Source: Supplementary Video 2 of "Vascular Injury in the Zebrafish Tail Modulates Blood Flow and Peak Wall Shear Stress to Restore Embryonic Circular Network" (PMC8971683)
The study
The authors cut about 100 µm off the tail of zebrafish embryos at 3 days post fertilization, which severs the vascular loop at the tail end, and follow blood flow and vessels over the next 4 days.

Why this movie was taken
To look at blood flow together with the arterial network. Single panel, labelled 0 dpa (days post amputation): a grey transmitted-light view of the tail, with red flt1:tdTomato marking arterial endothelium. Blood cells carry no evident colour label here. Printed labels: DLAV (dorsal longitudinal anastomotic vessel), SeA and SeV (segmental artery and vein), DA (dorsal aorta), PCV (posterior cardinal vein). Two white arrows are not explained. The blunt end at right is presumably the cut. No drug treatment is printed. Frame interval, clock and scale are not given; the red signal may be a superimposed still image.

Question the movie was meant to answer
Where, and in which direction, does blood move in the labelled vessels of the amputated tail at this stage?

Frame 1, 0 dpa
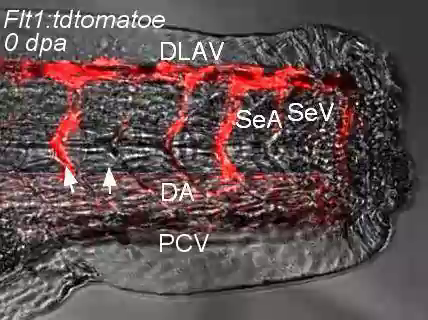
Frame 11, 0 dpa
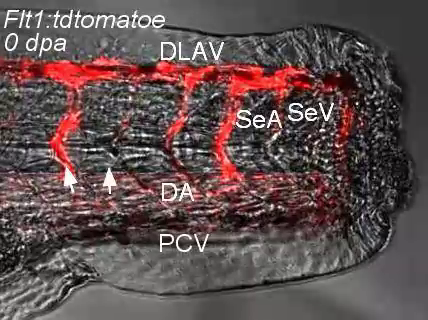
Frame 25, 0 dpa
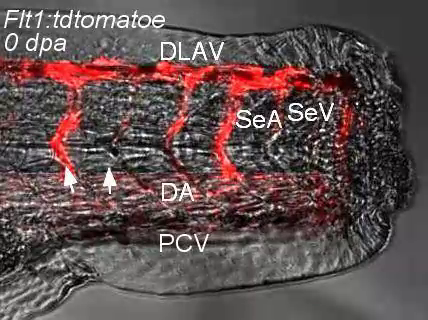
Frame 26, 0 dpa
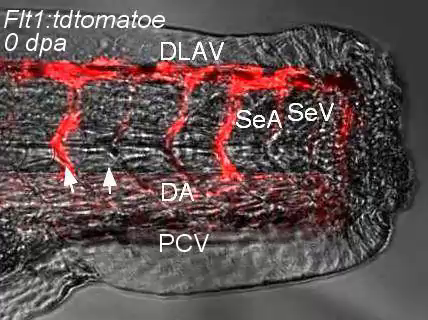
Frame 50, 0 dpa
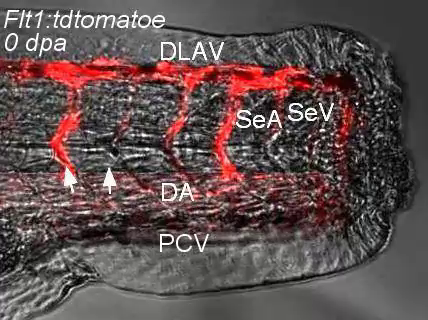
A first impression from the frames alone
One segmental artery turns rocking aortic blood into one-way dorsal flow. Seen: the DA column headward of this vessel surges tailward and slides most of the way back each beat. Cells in the vessel climb with the surge, pause, and barely slip back before passing into the DLAV. Inference: the side branch acts as a rectifier although the aorta it leaves reverses. A low-pressure DLAV outlet could explain this. So could resistance or narrowing at the vessel base during recoil, or red cells wedged in a narrow lumen that cannot easily be drawn back. No valve is known at SeA origins. The background expects rerouting but not this conversion.

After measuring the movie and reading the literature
Aorta blood rocks; side branch flows one way
In one zebrafish filmed just after its tail was cut, blood in the blocked main artery surged and slid mostly back in all ten measured heartbeats, while the one visible flowing side branch passed cells essentially forward only, probably because its upstream pressure dips without falling below its outlet pressure, although pressure was not measured.

A zebrafish tail cut at 3 days loses the loop joining its main artery to its main vein. The reader claimed that in the freshly cut tail the aorta's blood rocks while one segmental artery (SeA) carries cells only dorsally. In the one fish filmed, the pixels agree; the cause is untested.

Real motion is confined to the left part of the dorsal aorta (DA), the first arrowed SeA and the headward DLAV. The DA surged tailward about every 26.6 frames and reversed in 10 of 10 beats, returning 71% of its forward movement; a second run gave 73%. The SeA netted forward in 9 of 10 beats in each of two windows, with 4% and 9% backward movement; the two exceptions had almost no tracked movement. Of 14 followed streaks, 7 showed no pull-back and 7 showed 0.9-3.4 px. Cells continue headward in the DLAV. Static windows give 3.4-4.5 px of false excursion, so the claim rests on coherence with the beat: r 0.66-0.94 in the DA against at most 0.10.

'Rectifier' goes beyond the evidence. A blind elastic tube must reverse when pressure falls; a narrow branch reverses only if aortic pressure drops below its outlet's. This predicts that SeA flow lags the surge, and it does by about 3 frames, with 35% of advance during DA recoil. That rules out a base that shuts at once, not one that shuts late. Against this reading, the model explains only 45-48% of the waveform and fits no worse with a no-reverse rule, so it cannot decide. Wedged red cells remain a serious rival. Pressure, base width, an uncut 3-day sibling and DLAV block are the missing tests.

At 2 dpa the most distal DA window shows 1% return, but the next window headward 13%, and tracker error elsewhere is large. No other 0 dpa movie exists, so nothing was replicated.

The paper reports rerouting into nearby SeAs. In the parts read I found no aortic reversal; its Methods assume one direction per segmental vessel and discard opposing velocities. Figures 1 and 4 and three supplementary images were opened; several were not. The nearest known result is in people, where blocking leg arteries increases backward aortic flow (PMC3305441). What is left as new is one zebrafish case with a one-way branch beside it.

Verdict: a clear observation in one fish, physically ordinary, a new case of a known kind.

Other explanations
1. Red cells wedged in the narrow SeA resist being drawn back (about 20% as main cause; may add to the late full stop under the best reading). For: cells stop fully between surges; the paper says red-cell and SeA radii closely conform. Against: the same cells restart each beat. Plasma flow is invisible; untested.
2. Narrowing or resistance at the SeA base during recoil (about 7%). For: the no-reverse model fits slightly better (0.48 vs 0.45), too small to count. Against: 35% of advance falls during recoil, which excludes immediate closure but not late closure. Base width was not measured; the printed arrow covers it.
3. Returning DA volume passes through unseen vessels, such as paired out-of-plane segmental vessels or a leak at the cut (about 10%). For: only one focal plane is seen, and rocking fades over a short stub. Against: nothing direct. It would mean the visible SeA is not the only outlet.
4. Display, tracking or compression artefact (about 3%). For: static windows give 3.4-4.5 px. Against: streaks visible in raw kymographs, beat differs from key-frame interval, static windows do not follow the beat.

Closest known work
PMC3305441 (opened): nearest. Acute leg arterial occlusion in six people raised retrograde aortic flow. Same: closing a distal outlet makes the aorta reverse each beat. Differs: human MRI, no branch or single-cell record. What is left as new: the same in a cut zebrafish tail, with a neighbouring branch that stays essentially one-way, in one fish.
PMC8971683 (source, opened in part): rerouting into SeAs; DA reversal not found in parts read, SeA direction assumed.
PMC10721208 (opened by keyword): cell-and-plasma model of the zebrafish trunk with pulsatile pressures at aISV ends; passages read describe no blind, reversing aorta.
PMC9251365 (opened by keyword): pulsing red-cell velocity in DA and aISVs of intact 2-6 dpf fish, vessel types assigned by one travel direction; no amputation.
PMC5747476 (opened by keyword): red-cell occlusion of trunk microvessels; neglects pulsatile effects.
A zebrafish paper on capacitive pulse propagation, recalled from memory, was searched for and not found, so it remains an untested lead.

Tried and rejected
Drift and key-frame artefact as the cause: rejected. Same flow in the second arrowed vessel and more tailward segments: none seen. Amplitude alone as proof of rocking: rejected, static windows give 3-4 px. Reservoir model as proof: rejected, R2 0.45-0.48 and it does not discriminate. SeA base width: not attempted, covered by the arrow. Automated SeA velocity in Video_4 and Video_5: not used for one-wayness, low match quality.

